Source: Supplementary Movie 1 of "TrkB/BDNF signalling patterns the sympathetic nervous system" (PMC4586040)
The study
The authors film labelled neural crest-derived cells in living chick trunk explants. Primary sympathetic ganglia (PSG) first form beside the dorsal aorta and were already known to relocate dorsally later; the authors examine how the cells do this and what controls it.

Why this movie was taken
It is part of the basic description of unmanipulated ganglia, around the onset of dorsal migration (about HH stage 25). The movie opens with a drawn card of the transverse trunk: neural tube (NT), preganglionic neurons (PGN, green), dorsal root ganglion (DRG), ventral root (VR), notochord (NC), dorsal aorta (DA) and PSG (red). Then comes a single greyscale confocal view of labelled PSG cells; the label is probably EGFP, electroporated into premigratory neural crest. Unlabelled tissue is dark. In the matching figure the ventral root lies to the top right; the same orientation is likely here but not confirmed. Methods give transverse slices about 150 µm thick, imaged every 5 min. No clock or scale bar is visible in the frames supplied.

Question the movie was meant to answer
How do the ganglion's cells and their processes behave around this time, and does behaviour depend on position in the cluster?

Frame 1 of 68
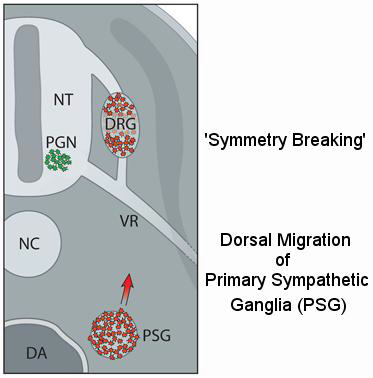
The sympathetic ganglion is built by neural crest cells that leave the dorsal neural tube, migrate ventrally and gather beside the dorsal aorta. Earlier work shows that BMPs from the aortic wall, with chemokine and neuregulin signals acting downstream, attract these cells and push them toward a noradrenergic fate, while N-cadherin adhesion helps them condense into the primary ganglion. That site is temporary: the ganglion later moves dorsally toward the ventral root, the route by which preganglionic axons leave the spinal cord to innervate it.

No living cells are visible yet; this is a drawn card. It places the PSG as a compact, round cluster beside the aorta, with an arrow toward the ventral root, and the preganglionic neurons in the ventral neural tube. Those neurons' axons could plausibly supply a dorsal cue, but the card does not show that.

A round cluster has no built-in front, so to move in one direction its cells must become unequal, perhaps by extending or stabilising more protrusions on one side. "Symmetry breaking" is the authors' name for that step. The live view must show whether cells facing the ventral root behave differently from those in the core or on the aortic side, or whether all edge cells probe alike.

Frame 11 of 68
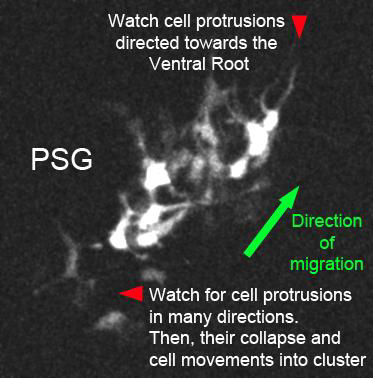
The ganglion's cells already look unequal along the migration axis, although this one held image cannot show movement. The captions settle the orientation, with the ventral root to the upper right. At that edge, a brightly labelled cell extends a long, fine process toward the root and a second, curved one beside it whose outer part is too faint to follow, and neighbouring cells also send processes outward on this side. Such thin extensions are probably actin-based and may sample guidance cues or matrix ahead of the cluster.

At the opposite, presumably aortic end, a faint, separate cell branches in several directions, as if it lacks a dominant front. Between the two ends, cells touch through processes that curve around dark, rounded spaces, probably unlabelled neighbours, since electroporation marks only some cells. The labelled group is elongated rather than round, but this sparse labelling means its outline may not be the ganglion's. The collapse and inward movement named in the caption have not yet been seen.

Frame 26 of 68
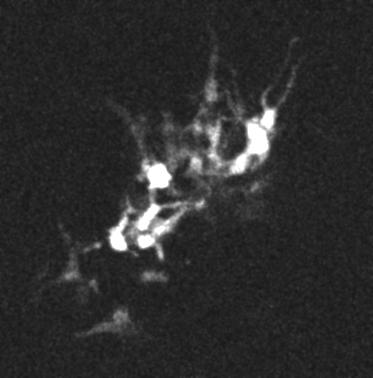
The ganglion's live record starts only here: the captioned view was a single held image from one time point later, so the pair spans one imaging interval and must be read backwards. Across that step processes change visibly while cell bodies barely shift, so the ganglion is probing its surroundings rather than migrating as a unit. At the ventral-root edge, the leading cell holds two long processes side by side, both pointing rootward. In the later still the companion's outer part is much fainter, so the change between them is fading or withdrawal, not growth. The long process on a more central cell also points outward here, but the caption hid its tip in the still.

The aortic end is just as active. A bright rear cell carries a short process pointing away from the root and the lowest faint cell a tapering one directed outward; both are shortened or gone in the still, while the faint branched cell keeps arms in several directions. Such rapid loss probably reflects actin turnover where tips fail to adhere. Protrusive activity is therefore not confined to the front; what differs is its directional bias. The collapse and inward movement are not yet evident.

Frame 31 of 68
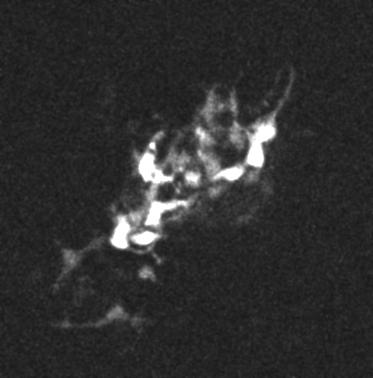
The ganglion's front now pulls back while its aortic end keeps rearranging in place, so this is withdrawal at one edge rather than contraction of the whole. At the ventral-root edge, the leading cell's two processes shorten, one fading almost away, and its body shifts back toward the cluster by less than half its own width. The central cell's long process shrinks and is lost, so rootward extensions here are probes that can be given up, not stable tracks. The rear margin stays where it was, and the lowest faint cell shifts only slightly rootward, which argues against simple drift, although fading of the faintest processes could partly be loss of focus.

Withdrawal is selective. A rounded cell on the flank loses its outward process but sends arms upward and into the cluster; the faint branched cell sheds branches, then becomes bipolar, with one arm reaching the cluster. The lowest cell retracts, then regrows a long process away from it. The caption's announced collapse concerns these aortic-side cells, and it has not begun. Where cells do pull in, actomyosin tension probably exceeds matrix adhesion, with contacts such as N-cadherin perhaps holding neighbours together.

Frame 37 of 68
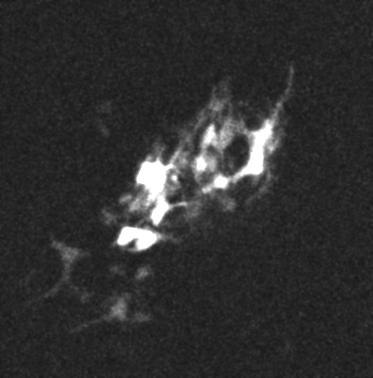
The ganglion is compacting mainly through local rearrangement at its trailing and flank side, while its ventral-root edge holds its ground. The two bright cells at the aortic end draw together early into one mass, and the flank cell gradually withdraws its upward arm, rounds up and packs against its neighbour; saturated signal hides whether they adhere or merely overlap. This would fit cortical actomyosin tension working with cell-cell adhesion, though neither is labelled.

At the front, the leading cell's long process keeps its reach while its fainter companion disappears, so withdrawal there was selective rather than complete. The cell just behind shifts inward, and a thin bridge to the leading cell becomes clearer, suggesting contact is maintained under stretch.

Compaction does not yet gather everyone: the faint branched cell loses its arm to the cluster, then branches again with a process pointing away, and its body stays where it was. An arm that reaches the cluster is therefore not enough to bring its cell in.

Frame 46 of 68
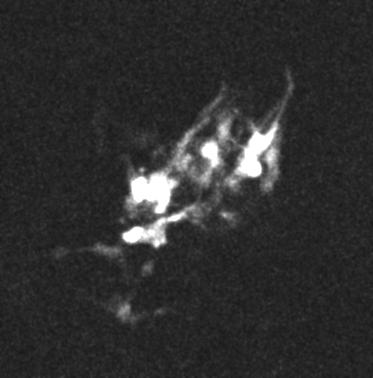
Cells at the rear are now polarising toward the cluster and the ventral root, so the front's directional bias appears to be spreading through the ganglion. The lowest bright cell of the cluster loses an outward process and extends a thickening one inward, rootward. The packed flank mass resolves into two bodies that part and then touch again, so their contact is dynamic. A long, straight process running rootward beside them sharpens, parallel to the leading cell's.

The collapse named in the caption begins with the faint branched cell, which had stayed put: it sheds branches, stretches an arm toward the cluster, and only then does its body follow, covering roughly one cell diameter in the last few time points until it lies beside the rear cell. Extending first and moving the body second suggests adhesion at the arm followed by actomyosin-driven translocation, though a guidance signal or direct contact could set the direction. The lowest faint cell merely swaps its outward process for one on its other side.

At the front, the leading process persists while the rounded link behind disappears as the leading cell's rear rounds up, perhaps by retraction into it.

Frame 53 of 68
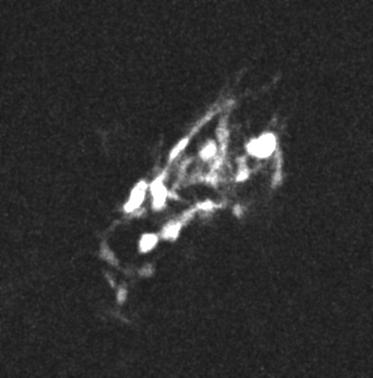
The ganglion keeps its rootward polarity even though its leading cell loses its front, so direction seems to be held by the group rather than by one leader. The leading cell first stretches into a spindle, then quickly loses its long process and rounds up, leaving a small separate body behind. Actomyosin contraction after loss of adhesion could do this; rounding before mitosis is an alternative, but no division is seen.

Meanwhile the two flank cells part and elongate toward the root. One is now continuous with the long process beside it, which thickens, carries a swelling forward and ends in fine branches reaching past the rounded leader. That swelling could be advancing cytoplasm or an overlapping cell. The rear cell's inward process also lengthens, while its body becomes two linked swellings.

The faint aortic-side cells withdraw outward processes and line up, one reaching the flank cell while the lowest body moves closer. This strengthens the case for rearward spread of polarity, through contact or a shared cue.

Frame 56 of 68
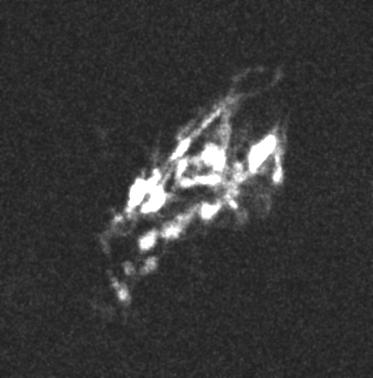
The leading cell regains its polarity after rounding: it stays rounded at first, then stretches again along the rootward axis, with only faint extensions ahead. Because no division accompanies this rounding, it looks more like a contractile pause than mitosis. The long process beside the flank keeps its reach meanwhile, and its two fine terminal branches lengthen and curve toward each other, as if still exploring rather than committing to one path. Its swelling barely advances, which weakens my suggestion of cytoplasm flowing forward.

Behind the front, the flank cells broaden and pack together again around a small dark gap, so they cycle between elongating and compacting. In the rear cell's chain, the foremost swelling enlarges while the bodies behind hardly move, perhaps from forward transport or an overlapping cell. The core brightens and shows new bodies in a single step, but cell-free background brightens at the same instant, so the imaging settings or depth changed; neither this nor the swelling's sudden growth is evidence of cells or cytoplasm arriving. The ganglion remains oriented rootward without clear net advance.

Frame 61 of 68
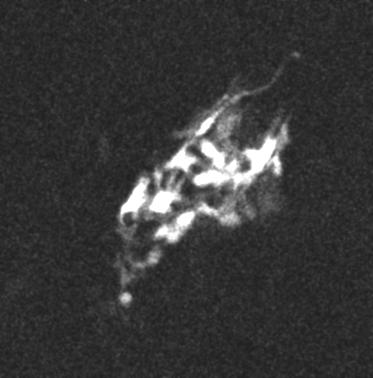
The ganglion now favours one exploratory branch while cell bodies begin to follow. Of the long process's two terminal branches, one shrinks to a stub while the other quickly reaches farther toward the root, then holds; a small knob appears at its tip at some time points and not others, perhaps a growth-cone-like ending that comes and goes or moves through focus. Selective adhesion or a local cue could stabilise this branch.

The swelling behind it separates from a bright body and advances steadily along the process, by a little more than one cell diameter, reviving the idea of forward cytoplasmic transport that I had weakened, though a translocating cell would look similar.

The flank cells separate again: one shifts inward and becomes joined by several fine parallel strands to the cells ahead, while the rear one elongates rootward. The two bodies at the rear of the chain merge and edge forward. The leader does not advance, but its rear becomes continuous with the core. The front thus holds while the rear closes up, probably through contractility and contacts, although saturation may hide simple overlap. The lowest faint cell is the exception, rounding up in place at the end of a thin strand.

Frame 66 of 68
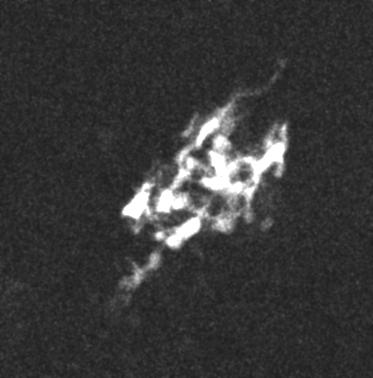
The ganglion keeps closing up from behind while its foremost process stops advancing, so rear compaction and front exploration are not tightly coupled. The lowest faint cell, which had been the exception, soon moves along its strand toward the cluster, by about one cell diameter, and stretches out in line with the cell ahead, leaving faint traces behind. The next cell forward in the chain straightens into a rod pointing rootward. Probably both pull on adhesions or neighbours ahead of them.

The favoured branch gradually shortens a little and thins, while its rival disappears, so even the longest extension is not a lasting hold. The swelling behind stays put but thickens, as the bright body at its base thins into a beaded strand linking it to the inner flank cell. Cytoplasm or a cell body may be flowing forward and accumulating there, though overlap remains possible.

The leader shifts slightly rootward and stays joined to the core around a dark gap, perhaps an unlabelled neighbour. Rootward polarity persists without clear advance of the whole ganglion.

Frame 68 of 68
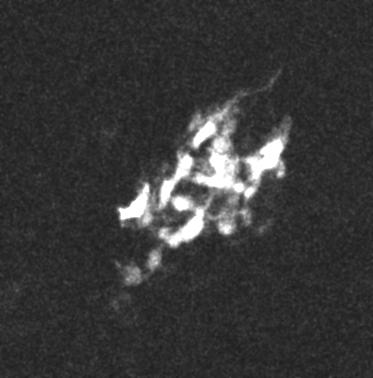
The ganglion ends the movie still polarised toward the root, its cells cycling between stretching and contracting rather than advancing together. The inner flank cell changes most: the beaded strand ahead of it rapidly fills into a stout rootward body, leaving a rounded neighbour behind. Cytoplasm, or the cell body itself, probably moved along an arm already in place. The swelling farther forward instead shortens, slips slightly back and loses its visible link to this cell, which weakens my suggestion that material was accumulating there.

The long exploratory process keeps shortening and thinning. The leader's outward processes fade as its body broadens, and its ring of contact with the core opens, leaving beaded remnants, so these links are transient. At the rear, the lowest faint cell rounds up again, tethered by a thin strand.

Position thus biases protrusion direction without fixing each cell's behaviour. This movie shows persistent polarity and local compaction, but not clear dorsal migration or the cue behind it.

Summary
Sympathetic ganglion cells condense beside the aorta and must later move dorsally, which requires a round cluster to become directional. No clock is shown, and the captioned view (frames 11–25) is one held image taken from the second live time point. Live time therefore runs from frame 26 to 68; at 5 minutes per frame that is about 3.5 hours.

At the start (frame 26), cells at the ventral-root edge already extended long rootward processes, while aortic-side cells branched several ways. Front processes were then selectively withdrawn (frame 31, about 25 minutes), and flank cells packed together (frame 37, about 55 minutes). By frame 46 (about 1.7 hours), aortic-side cells were collapsing their outward arms and moving in, and rear and flank cells increasingly aligned rootward. The leading cell rounded up around frame 53 (about 2.3 hours) and re-extended by frame 56, while a flank process was near its own longest at frame 61 (about 2.9 hours), then shortened by frame 68.

The labelled group shortened by about a quarter along the root axis without narrowing or widening much. Both ends contributed: the lowest aortic-side cell moved in by about two cell diameters, while the leading cell ended slightly less than one diameter behind its starting place. Actomyosin contraction and cell contacts probably drove this compaction, but neither was labelled.

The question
The movie answers this partly. Processes extend, branch and retract faster than cell bodies move, and cells alternate between stretching and rounding. Position matters: cells facing the ventral root mostly point toward it (frames 26–46), whereas aortic-side cells first probe several directions (frames 26–37), then increasingly turn inward and rootward (frames 46–66). The rule is a bias, since the leader rounds up at frame 53 and the lowest cell rounds at frames 61 and 68.

The movie shows polarity and local compaction, but not dorsal migration: the front did not advance. In the authors' Movie 2, the front does move rootward even after allowing for drift of a reference mark. This movie has no such mark, but ends moving in opposite directions cannot be drift alone. Partial labelling, one example, no visible ventral root and a step in imaging brightness at frame 54 limit the answer, and no guidance cue is identified here. In Movie 7, where the ventral root was ablated, the captions point out reverse extensions and most cells remaining "confused", which fits a cue from the root.

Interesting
First, rootward polarity outlasted the leader's rounding (frames 53–56), perhaps because direction is shared among cells. I am moderately sure of the event, less of its meaning. Laser-ablating leaders, compared with ablating rear cells, would test whether others take over the front.

Second, some cells seemed to extend an arm before their body or cytoplasm followed: the faint aortic-side cell by frame 46 and the inner flank cell by frame 68. This could resemble the saltatory migration of neurons. I am fairly sure for the first, whose arm appeared several time points before the body moved, and less for the second, where cells may overlap. Nuclear and centrosome reporters with sparse multicolour labelling would separate them, and blebbistatin would test the need for myosin.

Third, fine strands linked separating cells and then disappeared (frames 61–68). They could be adhesive tethers transmitting tension or merely retraction fibres. I am confident they are transient, unsure of their role. N-cadherin imaging, cutting strands to look for recoil, and blocking N-cadherin would distinguish these.

